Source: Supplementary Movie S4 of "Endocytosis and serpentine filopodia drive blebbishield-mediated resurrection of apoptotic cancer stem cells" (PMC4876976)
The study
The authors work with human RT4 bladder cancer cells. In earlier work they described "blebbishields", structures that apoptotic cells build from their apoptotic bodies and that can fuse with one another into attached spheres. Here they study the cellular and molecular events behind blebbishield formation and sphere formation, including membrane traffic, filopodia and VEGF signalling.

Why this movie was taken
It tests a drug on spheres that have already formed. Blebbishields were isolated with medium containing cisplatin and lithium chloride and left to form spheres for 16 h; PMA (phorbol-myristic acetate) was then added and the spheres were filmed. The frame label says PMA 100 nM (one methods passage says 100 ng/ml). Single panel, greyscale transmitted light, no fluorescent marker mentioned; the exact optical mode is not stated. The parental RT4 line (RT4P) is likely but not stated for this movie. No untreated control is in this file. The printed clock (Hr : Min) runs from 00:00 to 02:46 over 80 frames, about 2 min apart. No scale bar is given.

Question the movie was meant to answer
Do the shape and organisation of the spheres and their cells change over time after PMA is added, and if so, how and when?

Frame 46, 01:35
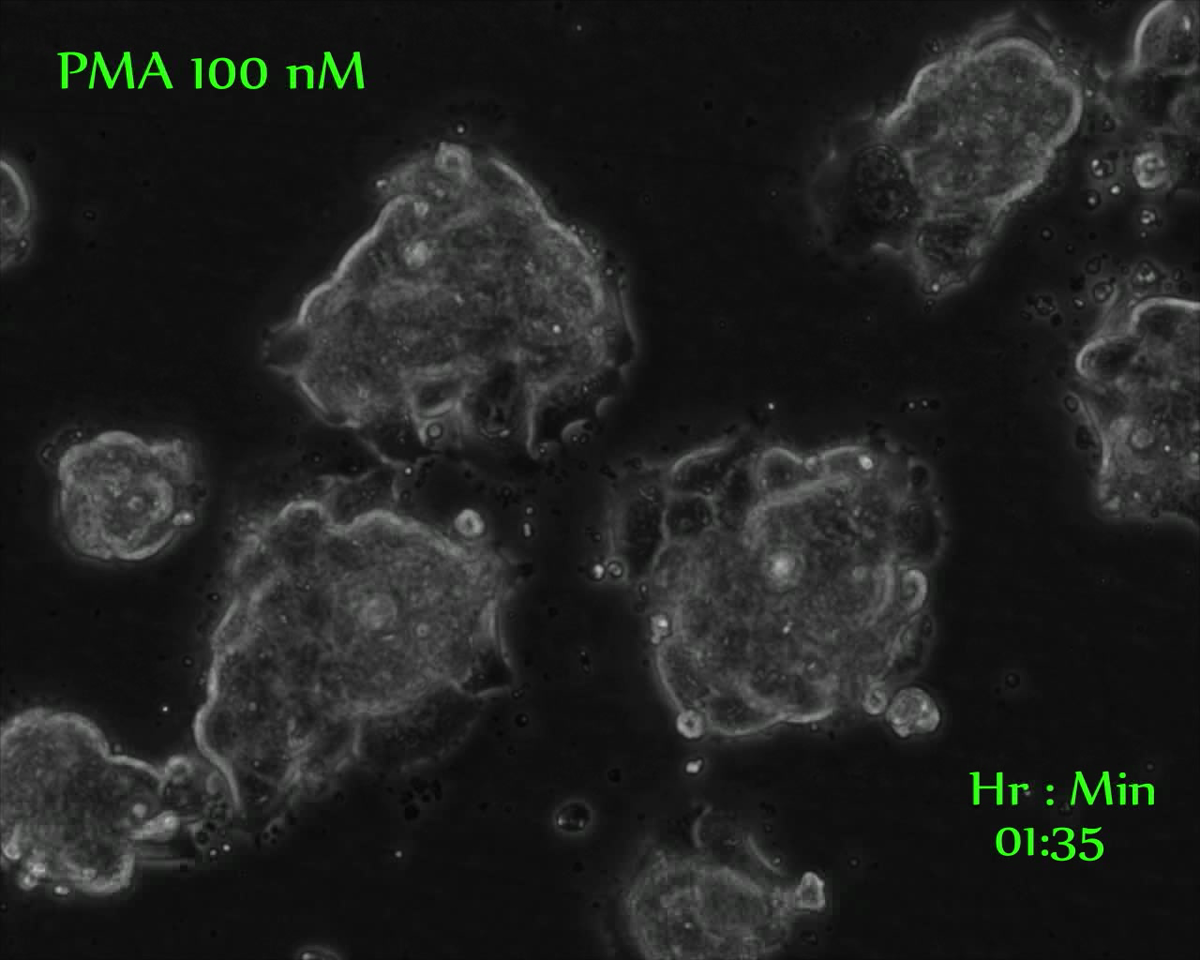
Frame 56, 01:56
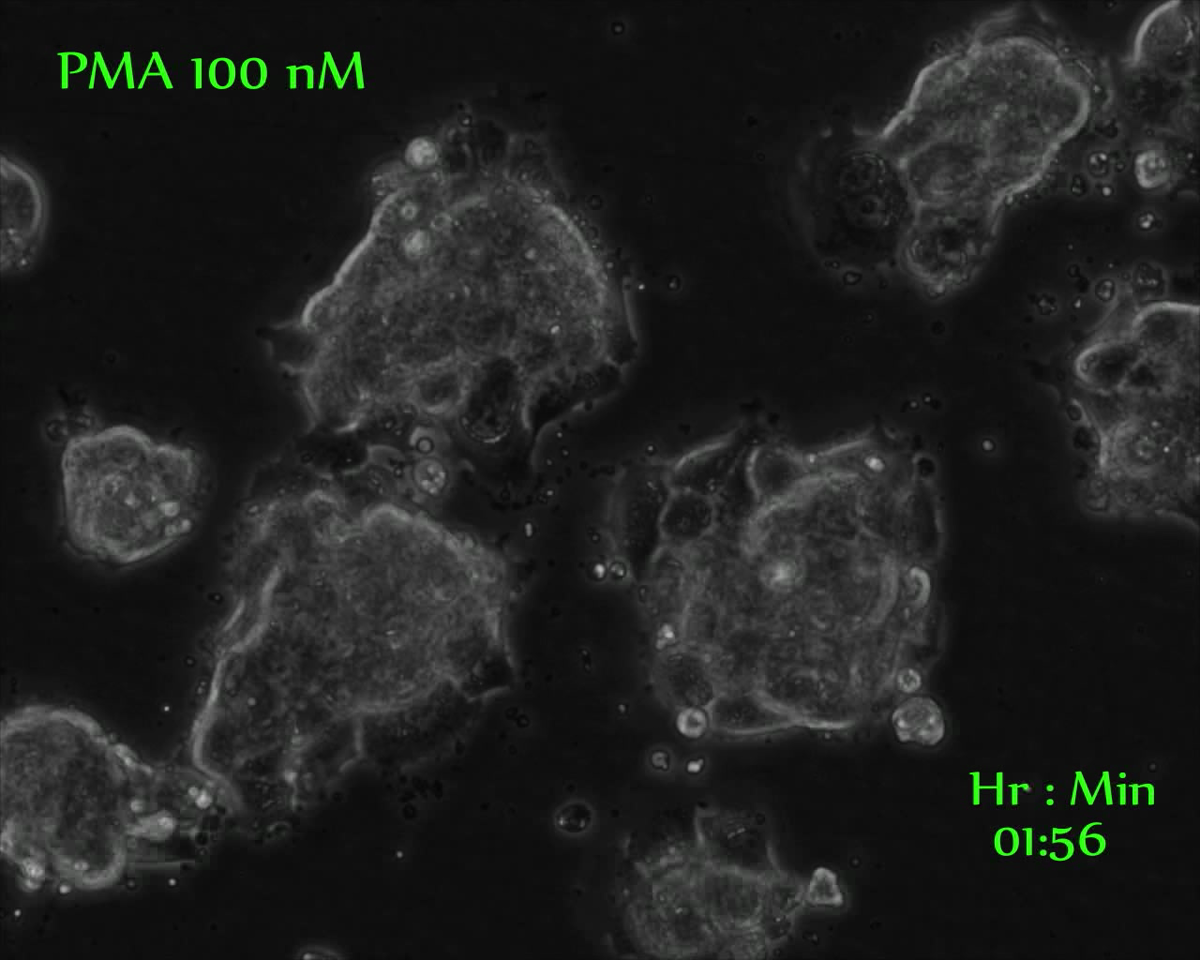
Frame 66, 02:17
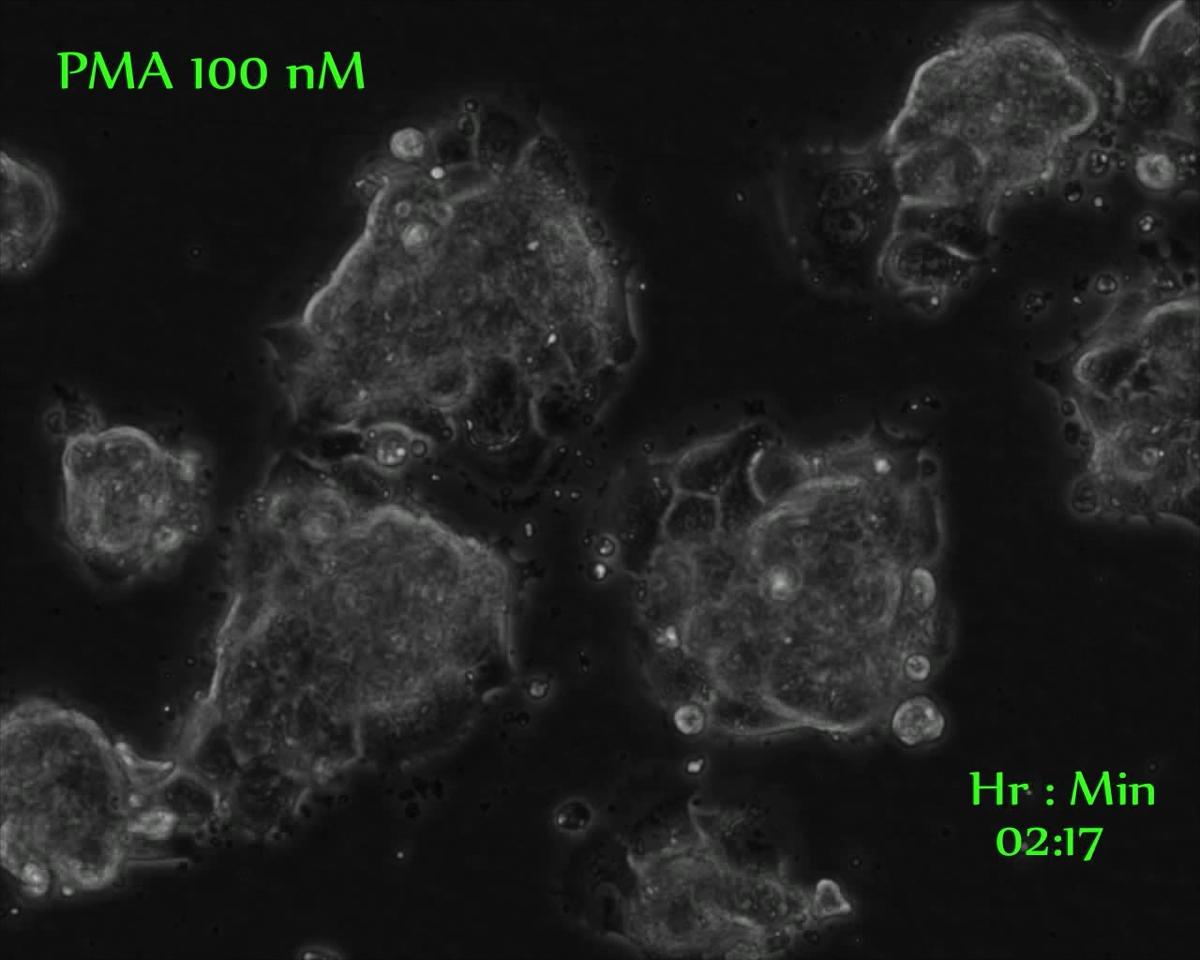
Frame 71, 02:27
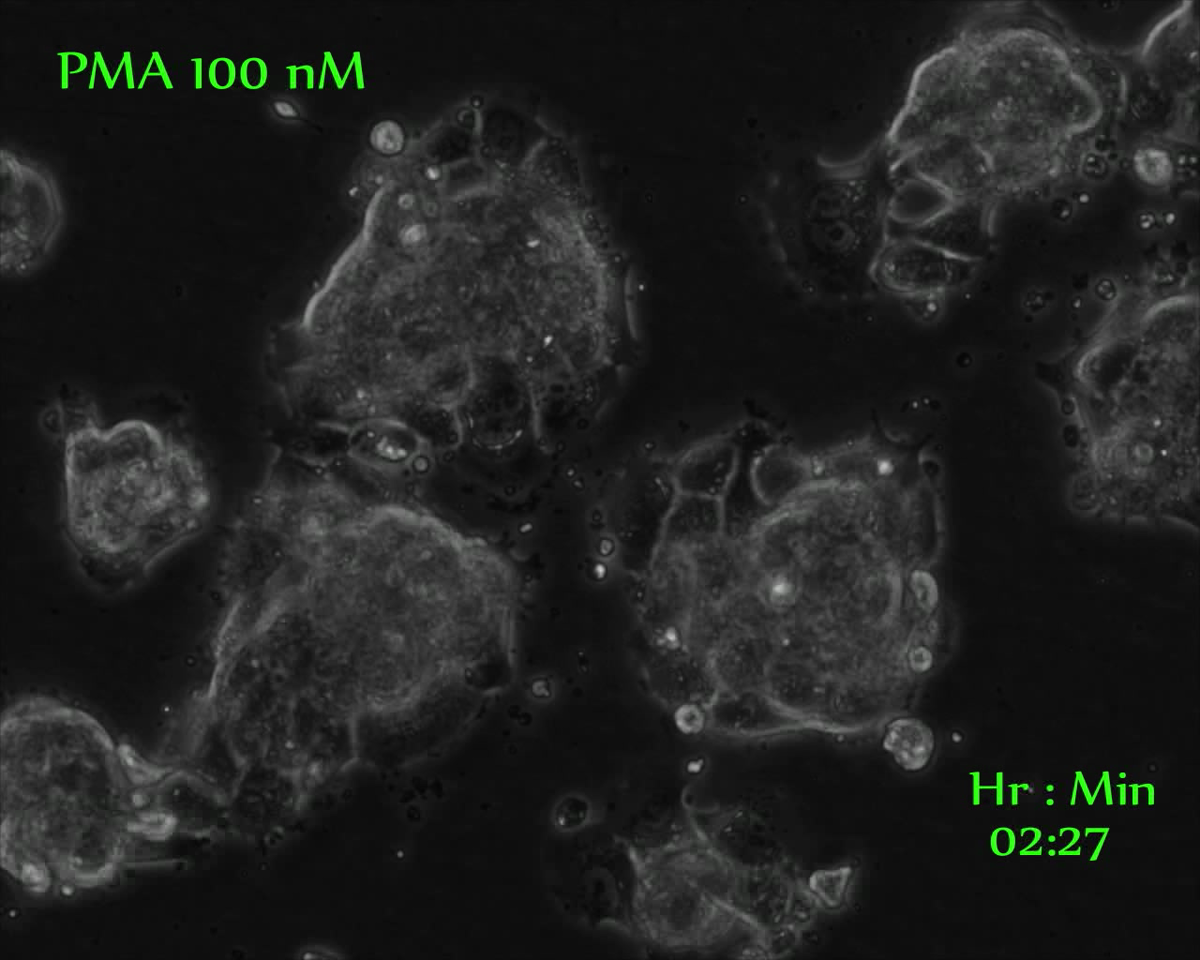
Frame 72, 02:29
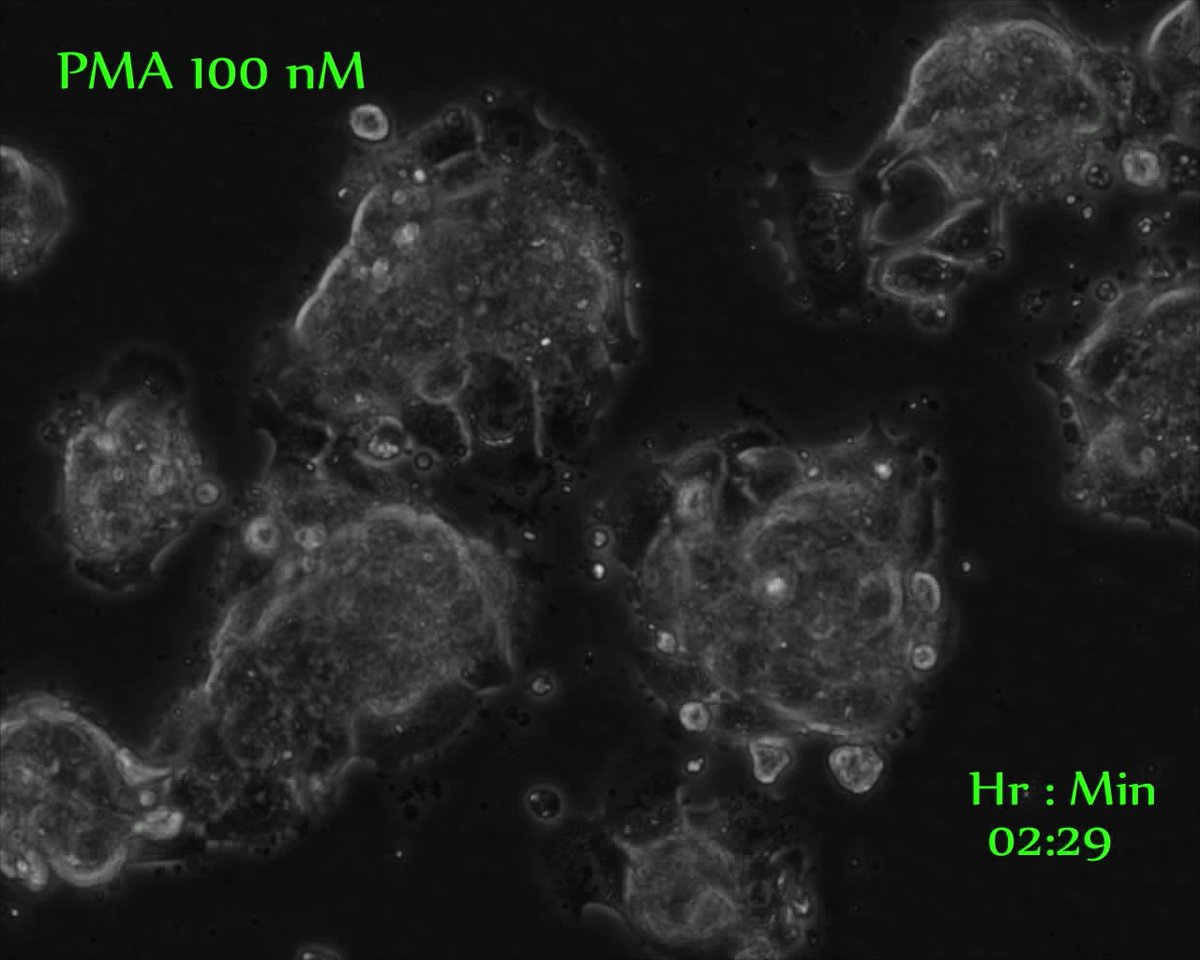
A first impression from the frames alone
A segmented round body becomes enclosed by a thin outline: possible engulfment or reattachment. The body stands beside the lower central sphere at 01:35 and shows a lobed interior around 01:43 to 01:56. It then comes to lie inside a lens or bracket-shaped outline by 02:02 to 02:06. Around 01:56 to 02:06 the outline seems to build up around it beside the upper sphere. The notes consider a flattening cell or trapped debris. A third reading is that a spread cell engulfs an apoptotic body, as epithelial cells can. A fourth is a blebbishield fragment joining the sheet. The outline opens and changes at 02:29 to 02:46, so identity is unresolved.

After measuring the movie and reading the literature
Spreading tumour cells carry and surround debris
As two drug-treated tumour-cell clumps flatten toward each other, one lobed round body between them is carried along and becomes ringed by a moving cell edge, which could be engulfment or simple trapping, and the movie cannot settle which.

The test that would decide this, a z-stack or membrane label showing whether the body is inside a cell, cannot be run on a single greyscale plane. What follows is one event: 1 of 4 tracked round bodies became encircled; 3 did not.

After PMA, the attached spheres flatten and their edge cells creep into the gap between them. At frame 46 a bright round body stands beside the upper rim of the lower sphere. Its sudden arrival coincides with a whole-image change without lateral shift, so refocusing probably revealed it, and its origin is unknown.

Frames 46 to 71 form a steady run, and the interesting part lies there. The body shows several bright lobes, which look like an apoptotic fragment but are not proof of one. It travels 98 pixels up and left by frame 62, then nearly stops. Meanwhile a junction on the leading edge of the lower sheet widens into a plate, passes over the upper side of the body and surrounds it at frames 59-62, first as a bracket and then as a lens. The share of directions with a bright rim steps from below 0.25 to roughly 0.6-0.9, and the before and after ranges stay apart when centre and radius are varied.

Several measurements limit this. Random places in the textured field occasionally score as high (maximum 0.84), and coverage falls again to 0.50-0.64 after frame 75. Two bodies already at a sheet edge stay at or below 0.29, so touching a spreading sheet is not enough for encirclement. My first control positions were wrong and have been replaced.

The first reader's description is right, with two corrections: the outline comes from the lower sheet, and the late opening is partly confounded by refocusing.

Is it engulfment? The body becomes a clear chamber with bright remnants, and chamber and outline seem to bend together (by eye), as a phagosome might. But the first loop is wide, takes in loose debris, and a ring-shaped vesicle ends up outside, as when an advancing edge merely traps material. I rate engulfment about 42%, trapping 40% and a separately attaching or fusing cell 15%.

None of the three other movies repeats it on limited sampling, and no matched sphere movie without PMA exists, so PMA cannot be credited. The paper uses the movie only for polarization. Engulfment of dying peers by ordinary cells is established, and PMA drives membrane cups in carcinoma cells. What remains new is one unproven example in an unusual setting.

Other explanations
1. Trapping on top of, under or between two sheets as their fronts meet (about 40%). For: it happens in the closing gap, loose debris is ringed together with the body, the ring vesicle leaves, the outline breaks up late, and edge bodies elsewhere are not taken up. Against: apparent joint deformation of chamber and outline at 68-77. Not excluded.
2. The body is itself a cell or blebbishield fragment that attaches, and the lens is its own margin or a fused cell (about 15%). For: the paper reports reattachment, and fusion with mitotic cells. Against: the outline starts tens of pixels to the left and is continuous with the lower sheet before it surrounds the body; the body's own halo persists inside. No dye or nuclear marker here.
3. Refocusing artefact (about 3%). It explains the first appearance at 46 and part of the change after 71, but not encirclement within 46-71.

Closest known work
NEAREST OPENED: PMC6796833 (passages): living NIH3T3 cells engulf dying peers, apoptotic ones included. Same: non-professional cells taking up dying cells of their own kind. Different: fibroblasts, no spheres, no PMA, and uptake is the measured result. Left as new: at most one unproven event in blebbishield-derived RT4 spheres.
PMC10615368 (opened, passages): PMA triggers macropinosome cups in SW480 colorectal cancer cells within minutes; same drug, but cups and dextran uptake, not cell fragments.
PMC5447132 (opened, passages): same blebbishield program; passages concern fusion and endocytosis, none on engulfment.
PMC9632905 (opened, but passages uninformative; abstract): live imaging of engulfment by senescent tumour cells, with biosensors lacking here.
PMC7448217 (abstract only): airway epithelial cells ingest apoptotic cells and VEGF inhibits this; since the source paper says PMA raises VEGF, this speaks against a PMA-driven uptake story.
PMC5712531 (abstract only): epithelial cells long known to engulf apoptotic cells.

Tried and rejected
The control bodies in a check were misplaced by about 20-24 px vertically (I had not subtracted the header of the frame sheet); those control values, including the 0.43-0.64 for the edge body, are withdrawn. A check repeats them with centres checked on pictures: C1 free lobed 0.07-0.29, C2 edge round 0.00-0.23, C3 edge curved 0.19-0.29. C1's centre slips at the last frames shown; its inner search radius also lies inside its actual edge, so it is an approximate negative. C4, a small edge body, was lost by frame 56 and is not counted. An automatic blob tracker followed the lobes rather than the body and an automatic ring fit was unstable, so target centres are hand-placed; the sensitivity test in a check covers this. Whether the body came from a bright patch on the lower sphere at frames 42-45 cannot be tested across the focus jump. Joint deformation was judged by eye only.

